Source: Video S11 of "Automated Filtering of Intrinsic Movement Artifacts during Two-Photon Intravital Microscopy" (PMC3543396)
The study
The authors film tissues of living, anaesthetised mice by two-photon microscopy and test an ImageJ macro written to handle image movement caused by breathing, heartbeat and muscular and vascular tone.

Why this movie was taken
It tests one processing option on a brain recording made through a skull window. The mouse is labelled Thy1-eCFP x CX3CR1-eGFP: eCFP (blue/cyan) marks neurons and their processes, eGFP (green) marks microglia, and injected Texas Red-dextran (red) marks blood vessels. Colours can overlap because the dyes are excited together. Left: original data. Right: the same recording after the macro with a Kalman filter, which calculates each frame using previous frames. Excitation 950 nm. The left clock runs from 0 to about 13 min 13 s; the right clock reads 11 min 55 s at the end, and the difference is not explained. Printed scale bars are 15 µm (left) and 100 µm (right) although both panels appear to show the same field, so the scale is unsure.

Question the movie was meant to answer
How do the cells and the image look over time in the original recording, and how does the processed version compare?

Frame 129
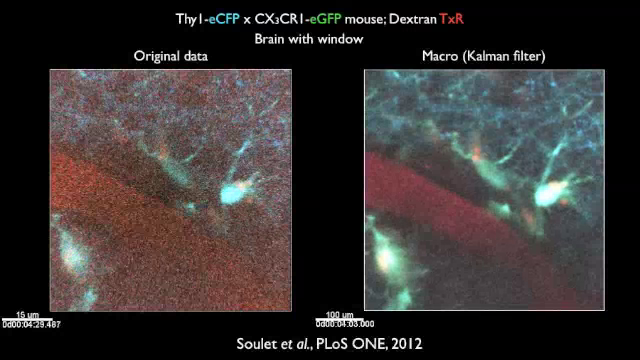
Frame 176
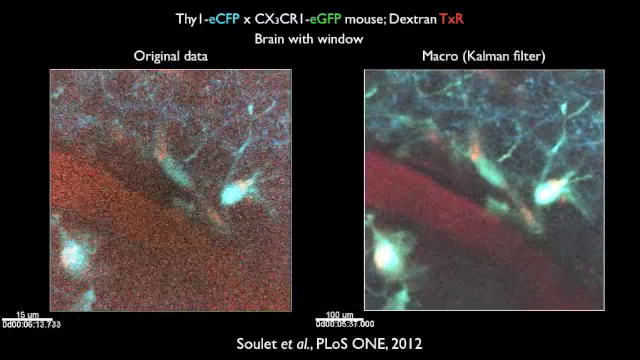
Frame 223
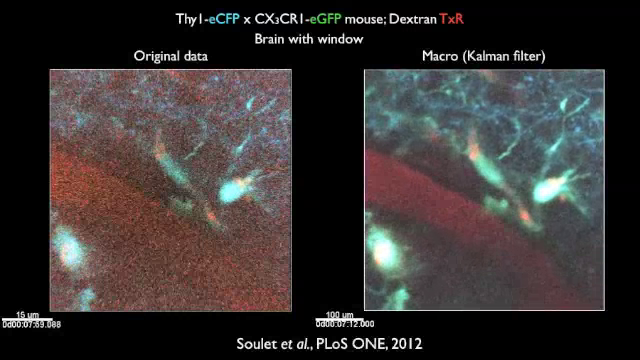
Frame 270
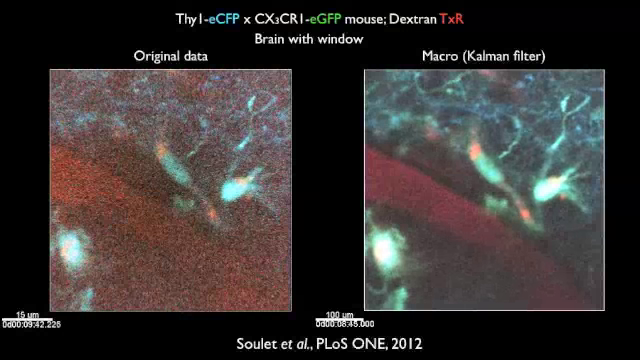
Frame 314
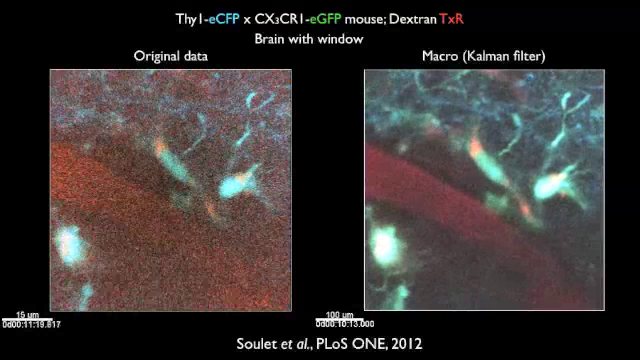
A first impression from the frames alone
The rod with reddish ends could be a CX3CR1-positive cell lodged in or wrapped along a small vessel. Seen: for about seven minutes a smooth, process-poor rod is flanked along one line by a reddish segment at each end. A faint strand joins it to the far spot, and none of these parts travels. Established knowledge: CX3CR1-eGFP also marks blood monocytes and perivascular macrophages, and a leukocyte filling a capillary displaces labelled plasma, leaving dextran on either side. Inference: a stalled or adhering intravascular cell, or a perivascular cell along a capillary, would give this red-green-red line. The competing view in the notes, granules inside a branched phagocyte, is supported because the rod emerges where the branched cell's hub lay and the red is brighter than the large vessel. Two overlying cells at different depths would reconcile both views.

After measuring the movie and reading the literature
Focus drift reveals a rod-shaped cell with red spots
A green rod with reddish ends beside a brain blood vessel is a stationary structure that comes into view as the microscope drifts in depth and fades when focus jumps back; its red spots resemble red patches in the two neighbouring immune-cell bodies more than dye on either side of a cell plugging a capillary, but this one movie cannot settle what they are.

What could not be tested comes first. There is no depth stack, vessel-wall label, pre-dextran recording or raw channel set, so the identity of this single rod and the origin of its red ends remain inferences.

The rod is really there. Frames 230-310 of the raw panel, aligned on a bright cell body, show a smooth green rod about 11 by 4 µm (if the 15 µm bar is right), a red patch at its upper end and a second red spot on the same line, joined by a faint strand. The parts do not move relative to the tissue.

Its arrival and departure are optical. Neuropil away from the rod changes pattern over the same period: similarity to the opening view falls from 0.98 to 0.48, then returns to 0.92 within about 20 frames. The rod follows this index (rho 0.95), as do the red ends (0.95, 0.90), while the early branch goes the other way. At matched focus, before-and-after values agree in the largest bin, less well for the reds in a smaller one. One cycle of change and return was seen. The authors' guide illustrates z-drift and manual refocusing, though not for this movie.

What is the rod? A lodged cell needs dextran-filled tube on both sides. In the paper's cortex movie S2, 6 of 7 capillary measurements give length/width ratios of 2.2-5.5; the red ends here give 1.44-1.53. One S2 piece is equally compact, so shape does not exclude a capillary. Both other large green cell bodies in the field (2 of 2) carry red patches as strong as the rod's, and one matches its size, while 9 smaller green objects do not. Autofluorescent granules are published in microglia of similar age. I favour a juxtavascular microglia or perivascular macrophage with red granules, about 60%; autofluorescence and swallowed dextran cannot be told apart.

Several results go the other way. The upper red has a tail, the patches are large for granules, and the lower spot lies off the rod on a faint strand. The lower spot peaks earlier than the rod, so depths differ. Brightness and flicker did not discriminate. A capillary-associated cell keeps about 25%, a cell in the lumen about 7%.

No new biology remains. The passages read do not mention the rod, and CX3CR1 cells lined along or wrapped on capillaries are well described (PMC8421455). The time course is a focus artefact; the static object is one unidentified cell.

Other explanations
1. Capillary-associated microglia or perivascular cell on an obliquely cut, dextran-filled capillary, about 25%. For: red and green lie on one line; upper tail; S2 shows such an arrangement, and its capillaries are brighter than its large vessel, so brightness does not exclude a capillary. Short capillary pieces can look compact (1 of 7, ratio 1.16). Against: 6 of 7 S2 capillary measurements (repeats of about four segments) have length/width 2.2-5.5, against 1.44-1.53 for the red ends at the same half-height rule; S2 dG/dR is 0.05-0.10 in clear capillaries against 0.48-0.63 here, but S2 reaches 0.20-0.32 where a green cell overlaps and displays may differ.
2. Leukocyte lodged inside a capillary, about 7%. For: red-green-red line, no movement. Against: no tube shown; the gap to the lower red holds a strand with green in it; greenish tip beyond. Flow or stalling could not be tested: red-end flicker (CV 0.09-0.10) is within that of green structures (0.08-0.17).
3. Unrelated objects at different depths, about 6%. The lower red peaks earlier and is falling by frame 312 while the rod still rises.
4. Real shape change of the branched cell, 2%: against, neuropil changes and reverses with it.

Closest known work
Nearest, opened: PMC8421455 (passages). In vivo two-photon of CX3CR1-GFP cell bodies lined along, wrapped on or at junctions of capillaries, about 30% of microglia, separated from CD206+ perivascular macrophages. Same: a CX3CR1 cell body aligned with a line beside vessels. Differs: depth stacks, vessel label and markers there; no capillary demonstrated here. Nothing is left as new beyond one unidentified example.
PMC10624656 (opened): lipofuscin-like autofluorescence in lysosomes of nearly all cortical microglia by P60-P90 (source mice are 8-12 weeks), a little in LYVE1+ border macrophages. Same: red-detected granules. Differs: fixed tissue, no dextran.
PMC8973892 (opened): autofluorescent microglial granules with multi-peak emission, slices and in vivo.
Listing only, not opened: PMC10952742 (pericyte-associated microglia), PMC9712536 (perivascular macrophages), PMC8962364 (leukocyte capillary stalls).

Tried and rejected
- First correlation with a ±4 px search seemed to show no return to the early view; this came from the 15 px y-drift. After soma alignment the return is clear.
- Flicker as a test of flow: red ends SD 10.4 and 8.9 vs 5.8 for the soma cap, which alone would favour moving blood; but green structures flicker as much, and upper red and green vary together (r 0.56), as jitter gives. Upper and lower red are uncorrelated (-0.04). Inconclusive.
- Colour as a plasma test: undecided, because of green overlap and 8-bit compressed RGB.
- Brightness against the large vessel: not discriminating.
- Shape of red patches vs S2 capillaries: favours patches over tubes but not cleanly, 1 of 7 overlaps.
- Kalman panel not measured because it lags.

